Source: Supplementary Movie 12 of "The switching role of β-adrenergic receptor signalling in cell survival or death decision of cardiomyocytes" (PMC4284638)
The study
The authors combine a mathematical model with experiments on cultured ventricular heart muscle cells, freshly isolated from adult male Sprague-Dawley rats, to ask how the strength of β-adrenergic receptor stimulation relates to cell survival or death. The receptors are stimulated with isoproterenol (ISO), which acts on both β1 and β2 receptors.

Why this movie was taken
It is part of a test of the ERK1/2 branch of the signalling network, using PD98059 (PD), a MEK inhibitor that blocks this branch. Two conditions are shown side by side: left, 1 nM ISO alone; right, cells pre-incubated with PD98059, then 1 nM ISO. The images are greyscale, and no fluorescent marker is described. In this study, survival is scored by counting rod-shaped cells with intact sarcomeric structure. Images were taken on an automated microscope every hour for 12 h (13 frames); the printed clock runs from 0:00 to 12:00. No scale is given for this movie.

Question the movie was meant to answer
Does blocking MEK change the survival of heart muscle cells kept in 1 nM ISO over 12 h, and if so, in which direction?

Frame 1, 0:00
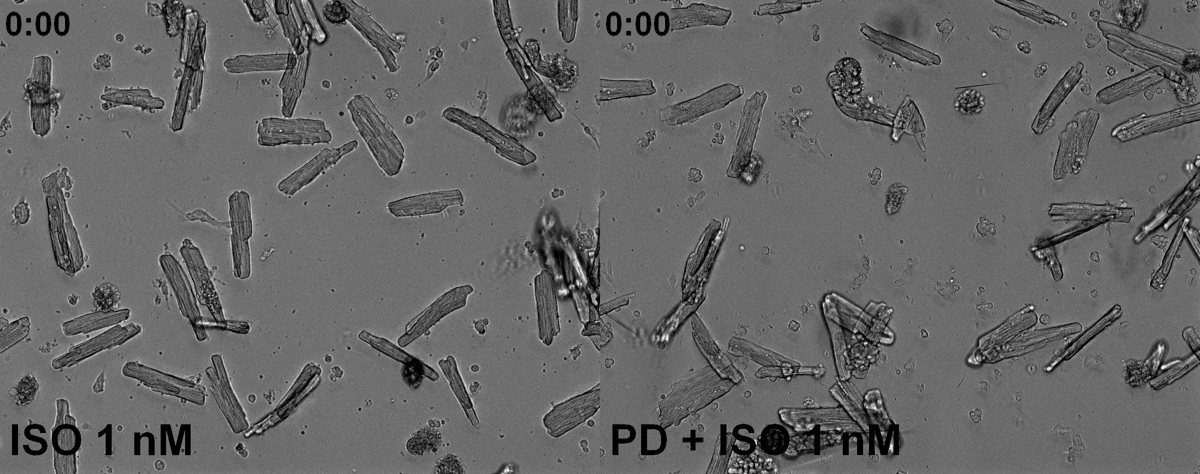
These are adult rat ventricular myocytes, terminally differentiated cells that cannot be replaced by division here, so each loss is permanent. Their rod shape comes from myofibrils packed along the long axis, and the stepped, blunt ends are where intercalated discs once joined neighbours. Staying long and relaxed takes ATP, low resting calcium and an intact membrane; when these fail, the myofibrils typically hypercontract and the cell collapses into a ball. That is why rod shape can serve as a survival score.

Isoproterenol drives β1 and β2 receptors through Gs, cAMP and PKA, raising calcium cycling and energy demand. The same receptors can also engage ERK1/2, which in other cardiac work often favours survival, for example by restraining pro-apoptotic Bcl-2-family proteins. PD98059 keeps MEK from activating ERK, so the comparison asks whether that arm matters at a low, 1 nM dose.

At the start most myocytes in both conditions are rods, with lengthwise texture and sharp edges in the close-up. Rounded, granular or blebbed cells are already present on both sides, probably isolation casualties, and the PD field has some conspicuous blebbed clusters, so later losses must be judged against each field's own start. Small spindle cells are probably fibroblasts.

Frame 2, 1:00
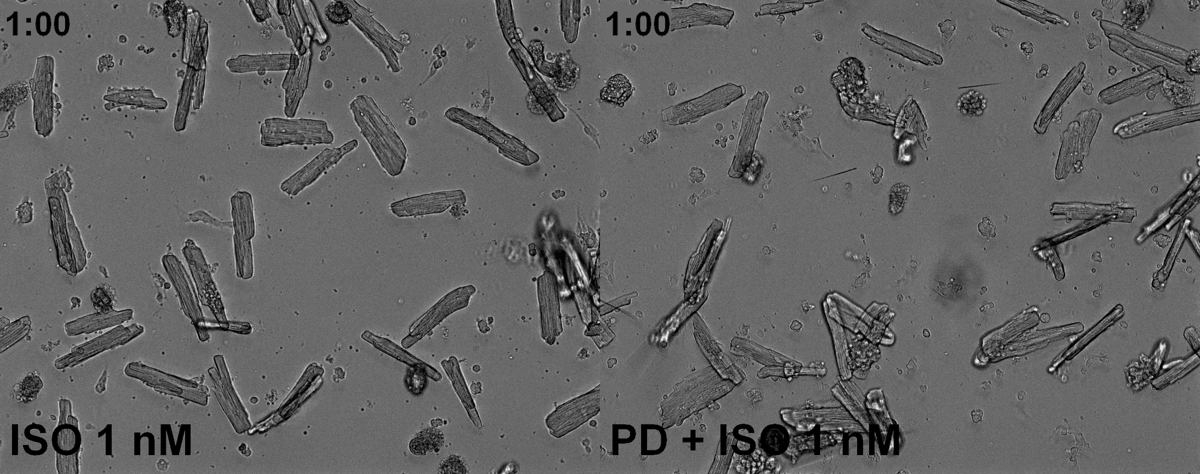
The first myocyte loss comes within the first hour, with MEK blocked. A rod reaching into the PD field from its edge beside the ISO-alone field, with lengthwise texture and a blunt end at 0:00, is gone by 1:00, and a compact, granular, blebbed cell sits in its place. That fits hypercontracture: once ATP or calcium control fails, the myofibrils pull the cell into a ball within an hour. A rod drifting out as a dead cell drifted in is possible but less likely.

The other rods that can be followed in both conditions keep their length, blunt ends and lengthwise texture, so their energy supply still seems sufficient to keep the myofibrils relaxed. Receptor-to-PKA signalling normally develops within minutes, and pre-incubation should already have blocked MEK, so neither 1 nM ISO nor loss of ERK signalling is broadly lethal this early. One early loss could as easily be isolation injury as lost ERK protection.

Elsewhere the changes are loose material. In ISO alone, a granular round cell no longer lies over a rod, which is intact underneath. In the PD field, a compact refractile body and an out-of-focus body have appeared in previously empty places and should not be counted as deaths.

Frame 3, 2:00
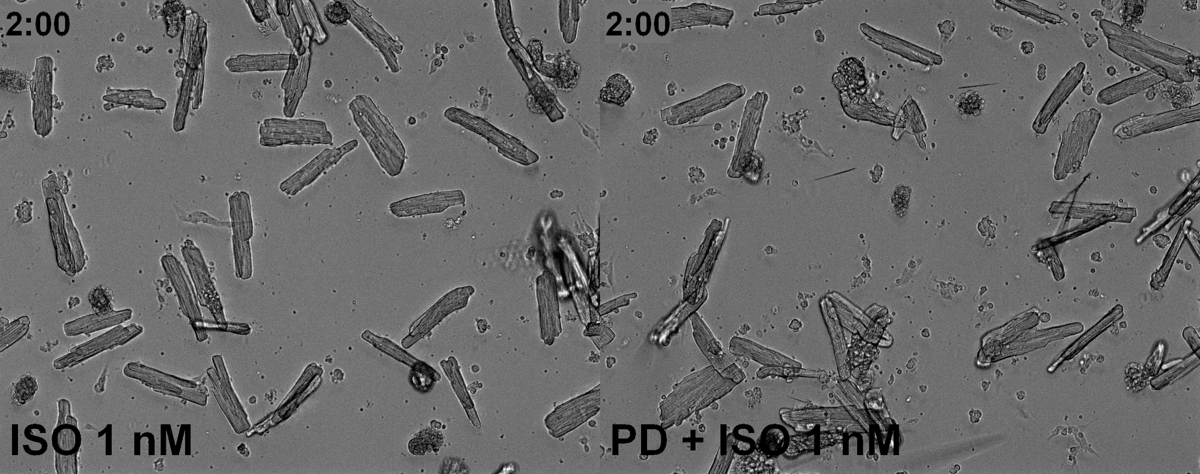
The myocytes that were still rods at one hour hold their length and lengthwise texture in both conditions at two hours, with no clear new collapse. The cell that balled up at the edge of the PD field stays compact and in place, which fits irreversible contracture better than drifting debris. Low-dose ISO remains broadly tolerable even with MEK blocked, and one early loss is no basis for a survival difference. Any loss of ERK protection would have to build up more slowly, or other arms are compensating for now.

The rest of the PD field changes mainly around the rods. The out-of-focus body and the compact refractile body have gone, as loose material would. In the lower cluster, a small granular body now sits below the blebbed cell, beside the still visible blunt end of a myocyte lying under it; it could be lodged debris or membrane shed by that cell. Small flat cells nearby show thin extensions, probably non-myocytes attached to the dish.

Straight, needle-like structures lie only in the PD field, and new ones now cross a rod. They could be crystals of the poorly soluble inhibitor, which would lower its effective dose, but the images cannot identify them.

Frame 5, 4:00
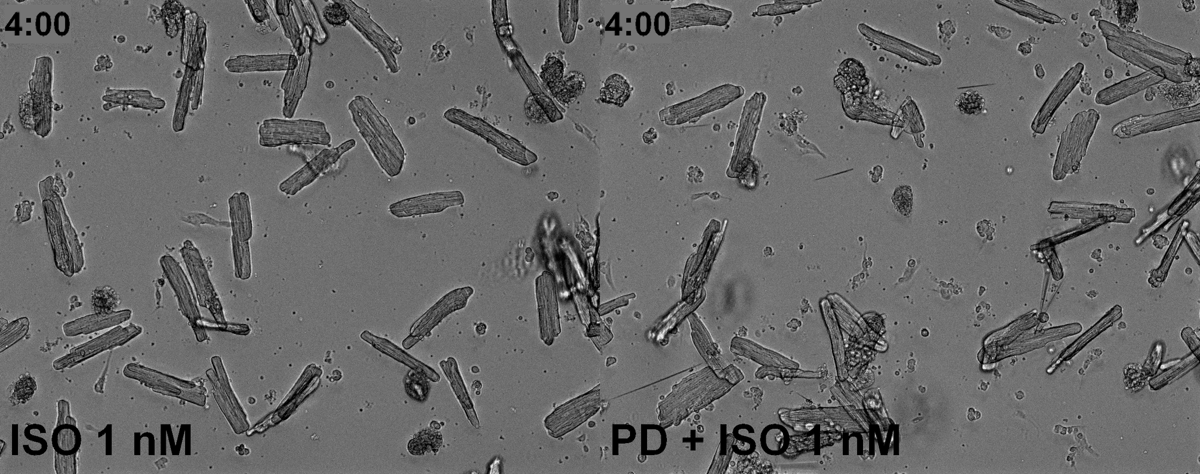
Some cells fail between two and four hours, while most isolated rods in both conditions keep their length and blunt ends. In the lower PD cluster, a blunt-ended myocyte crossing the arching rod draws in its free end, which is shorter by three hours and a rounded, dark body by four. That fits progressive hypercontracture, in which the shortening myofibrils pull the cell end inward, although the overlap hides how much of the cell is involved.

In ISO alone, two changes fall between three and four hours. A bent, granular cell beside a long rod, already abnormal at the start, pulls its neck in and becomes a second ball. A curved rod entering from the upper edge also withdraws its tip from its straight neighbour, and its end turns bright; it may be contracting or lifting off the dish, and its other end lies out of view.

Other changes are loose material: an ISO-alone granular cell has moved against an upright rod that persists, and in the PD field the needles left one rod and fine strands now reach a neighbouring group. One small PD cell near the paired rods has stretched into a spindle, probably a non-myocyte spreading on the dish, which suggests the culture is not broadly poisoned.

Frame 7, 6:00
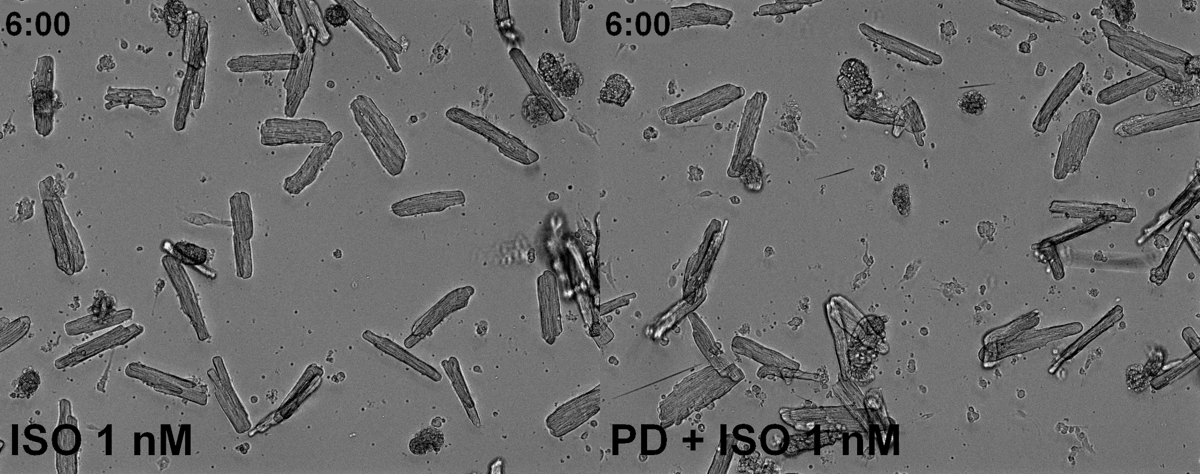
The clearest myocyte loss in ISO alone happens now. One of the paired rods is still long at five hours, but by six a short, dark, granular body sits at the pair's upper end, while its neighbour keeps its rod shape. The small refractile cell lying across the pair's lower end is now beside this body, as if dragged up when the rod shortened. That fits hypercontracture: calcium overload or ATP loss probably locked its myofibrils into contraction. The lower half of this rod was granular from the start, so it was probably injured before ISO pushed it further, if ISO did. Another ISO-alone rod, below a horizontal one, has shortened by about a tenth within the same hour and bent but keeps its texture, perhaps in partial contracture.

In the PD field, the isolated rods persist, but the rounded dark body in the lower cluster is now well defined. In the right-hand group, a tilted, refractile cell beside a granular ball has lost its lengthwise texture and turned dark and frayed since five hours, probably another failing myocyte, though its tilt makes it hard to score. Both conditions are now losing occasional cells, so blocking MEK shows neither protection nor clear harm yet.

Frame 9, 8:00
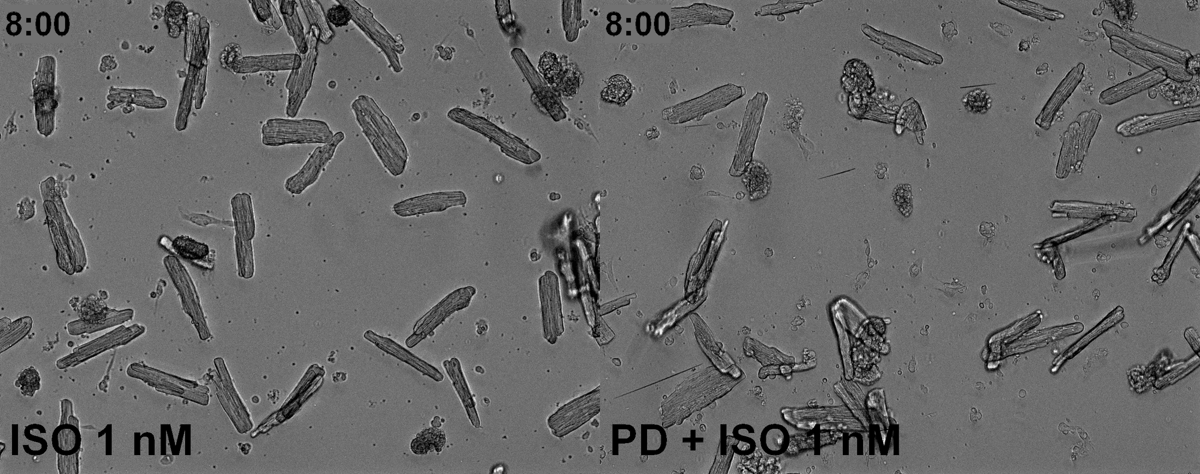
A myocyte with MEK blocked now fails. In the lower PD cluster, the rod beside the blebbed, arching group kept a fairly straight outline through seven hours, but by eight it is shorter, crumpled and jagged. That within-an-hour change fits hypercontracture, in which loss of calcium control or ATP lets the myofibrils pull the cell in on itself. An already curved, blebbed PD cell near the field's top also contracts further, its bend now a rounded swelling, but it was abnormal from the start and is not a new loss. One upright PD rod shows a scalloped edge; the same steps were there at 0:00 and come and go with focus, so they are not new blebs. With the earlier collapses at the edge and in the lower cluster, losses now look somewhat more frequent with PD, but the numbers are too small to claim a direction.

In ISO alone, the collapsed cell stays compact, as expected if contracture is irreversible, while its neighbour remains a rod. The shortened, bent rod has not worsened, so its energy supply may still be holding. Granular cells have shifted onto one rod and against the end of another, but both rods persist, so these are not new deaths.

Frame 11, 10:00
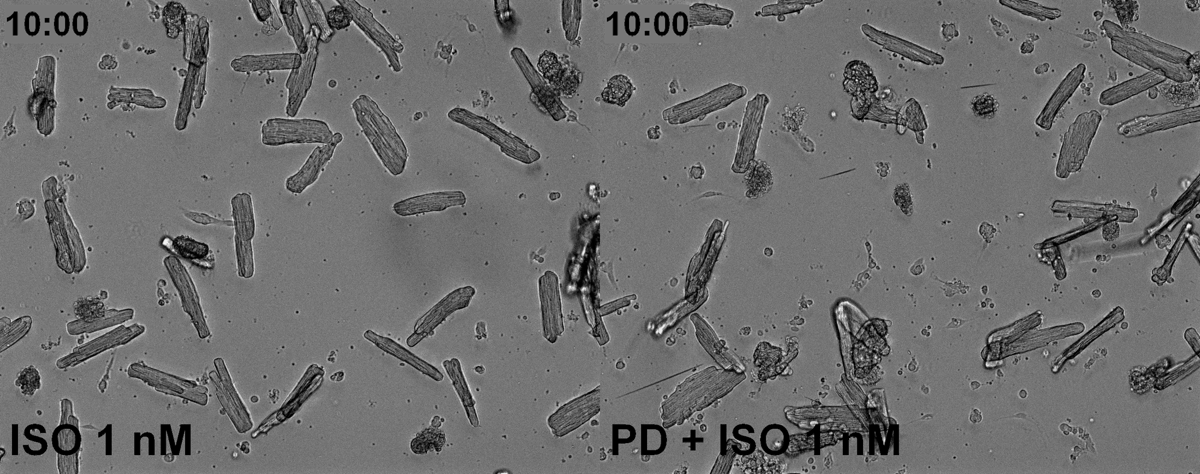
The PD-treated myocyte that crumpled by eight hours finishes its collapse: by nine it is a compact, granular, blebbed ball, and it stays that way at ten. This supports the reading of hypercontracture. With calcium control or ATP gone, the myofibrils probably kept pulling until the sarcomere lattice folded up, forcing membrane out as blebs. It is the same loss as before, not a second one.

Most other rods that can be followed in both conditions keep their length and lengthwise texture. Two PD rods, however, are slowly shortening: one overlapping a broad cell in the lower part of the field and one upright rod on the right are each about 8% shorter than at 0:00, against 0 to 4% in isolated rods measured for comparison. That could be mild, graded contracture; the first rod's end has turned bright, so tilting off the dish could explain part of it. A small round body now beside a rod in the right-hand PD group displaced no myocyte, so it probably drifted in. In ISO alone, a granular cell left a horizontal rod's intact end, and the out-of-focus stack at the edge is losing its rod outlines but cannot be scored.

At ten hours, clear losses are somewhat more frequent with PD, but too few to separate an effect of blocking ERK from chance.

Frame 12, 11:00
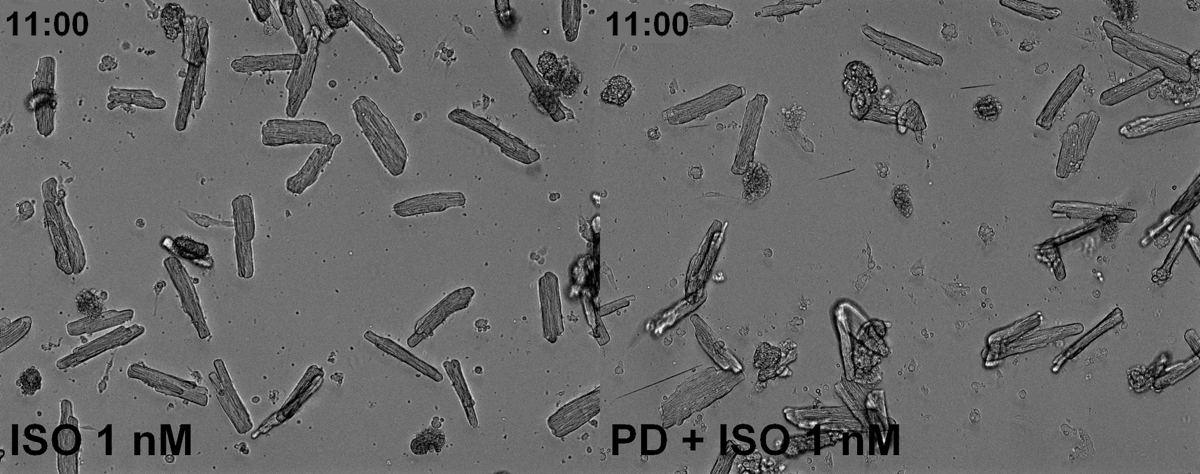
The myocytes in both conditions get through the eleventh hour without a clear new collapse. In ISO alone, the close-up rods keep the same length, blunt ends and lengthwise texture, so their ATP supply and calcium control still seem sufficient to keep the myofibrils relaxed. The main change there is the out-of-focus stack of rods at the edge, which has sunk into a more compact lump; a myocyte may have contracted in it, but it cannot be scored. A small cell at the end of a rod near the granular cluster has partly pulled in its long, thin process. It is probably a non-myocyte, so this says nothing about myocyte survival.

In the PD field, the upright rod with a stepped edge is unchanged apart from focus, so it gives no sign of blebbing and still counts as a rod. A long rod in the right-hand group, next to the cell that had frayed, now carries a small bulge at its blunt end, which may be an early bleb or a loose body touching it. The earlier collapsed cells have not recovered, and one quiet hour adds no survival difference between conditions.

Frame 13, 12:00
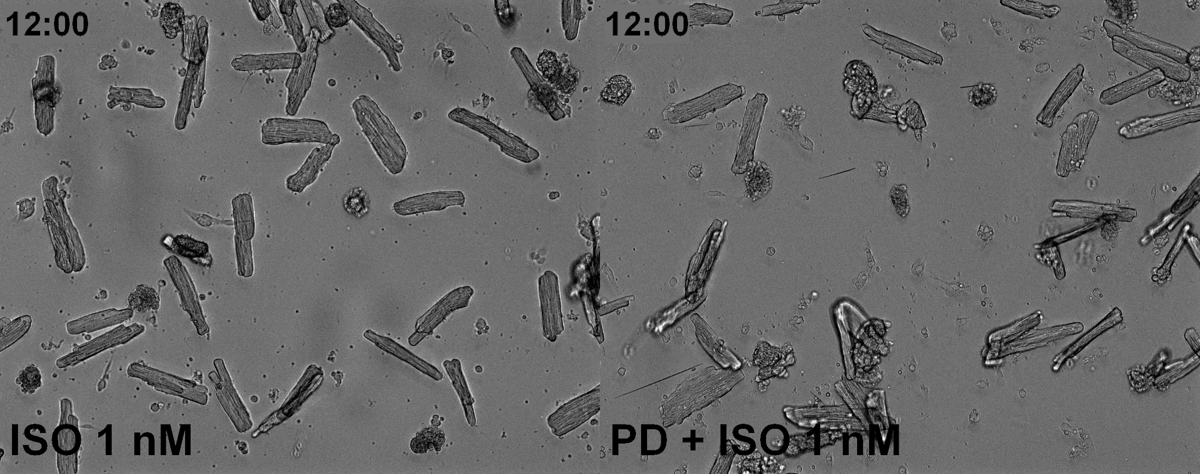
The myocytes in both conditions reach twelve hours without a clear new whole-cell collapse, so most rods still appear able to keep their sarcomere lattice relaxed. In ISO alone, the close-up rods keep their length and texture. The bent rod below the horizontal one is still not a ball, but it has crept about 6% shorter since eight hours and its thin tip is now a blunt knob, so its contracture is slow rather than arrested. A granular round cell now lies in open space where no rod was lost, and another has slid to the end of a paired rod; both are loose cells, not new deaths.

In the PD field, the bulge on the long right-hand rod is now a larger granular swelling at its blunt end, possibly the start of blebbing, while the rest of the cell stays long. The two slowly shortening PD rods are now about 14% shorter than at the start but remain rods.

The clear whole-cell losses are one in ISO alone and three with PD, with doubtful cells on both sides. That leans toward worse survival with MEK blocked, but it cannot exclude chance or confirm that ERK was blocked; that needs counts across many fields and phospho-ERK measurements.

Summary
Adult ventricular myocytes stay rod-shaped only while ATP and calcium control keep their packed myofibrils relaxed. Isoproterenol raises calcium cycling and energy demand through Gs, cAMP and PKA, and in other cardiac work the ERK branch opposes death; PD98059 should remove that branch.

Most rods in both conditions kept their shape and texture from 0:00 to 12:00, so 1 nM ISO was broadly tolerated. In ISO alone, one of a pair collapsed between 5:00 and 6:00 into a compact body, and a second rod shortened and bent by 6:00. With MEK blocked, a rod at the field's edge became a blebbed ball between 0:00 and 1:00, a blunt-ended cell in the lower cluster drew in and rounded between 2:00 and 5:00, and another rod crumpled by 8:00 and was a ball by 9:00. None of the collapsed cells recovered, which fits hypercontracture.

These counts are minimums. In ISO alone, a rod at the upper edge withdrew its tip from 3:00 onward, and an out-of-focus stack lost its rod outlines between 7:00 and 11:00. With PD, a tilted cell in the right-hand group frayed between 5:00 and 6:00, and its neighbour had a swollen end by 12:00.

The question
The movie answers this only partly. Comparing 0:00 with 12:00, most trackable rods survive in both fields, so MEK blockade has no large effect within 12 h. The clear losses, one in ISO alone (5:00 to 6:00) and three with PD (0:00 to 1:00, 2:00 to 5:00, 7:00 to 9:00), lean toward lower survival when MEK is blocked. That is the direction the study reports for its companion movie at 10 nM ISO, but with only a few dozen myocytes per field the difference here could be chance. PD also began with conspicuous blebbed clusters, and neither untreated nor PD-only cells are shown. Counting many fields and hearts, with phospho-ERK measured, would be needed.

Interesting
First, an ISO-alone rod collapsed within about an hour while its adjacent partner stayed intact through 12:00. The cell that failed already had a granular lower half at 0:00, so isolation damage may have lowered its threshold; mitochondrial reserve could also differ. I am confident of the event, not the cause. Calcium and mitochondrial-potential dyes, imaged every few minutes, could show which fails first.

Second, some rods contract by degrees rather than all at once. The bent ISO-alone rod lost about a tenth of its length between 5:00 and 6:00, paused until 8:00, then crept about 6% shorter by 12:00; two PD rods shortened by about 14% over 12 h, most of it after 6:00, while other measured rods changed by 0 to 6%. Partial contracture may be a slow step toward failure; bending or tilting could explain some of it. I am moderately sure. Sarcomere-length measurement, then ISO washout, would test it.

Third, needle-like structures appeared only in the PD field, from 0:00 to 12:00, and also lie in the PD field but not visibly in the ISO-alone field of the companion 10 nM movie. That makes precipitated PD98059, with a lower effective dose, more plausible, though it remains a guess. Imaging cell-free PD medium, checking phospho-ERK and using a more soluble MEK inhibitor would test it.

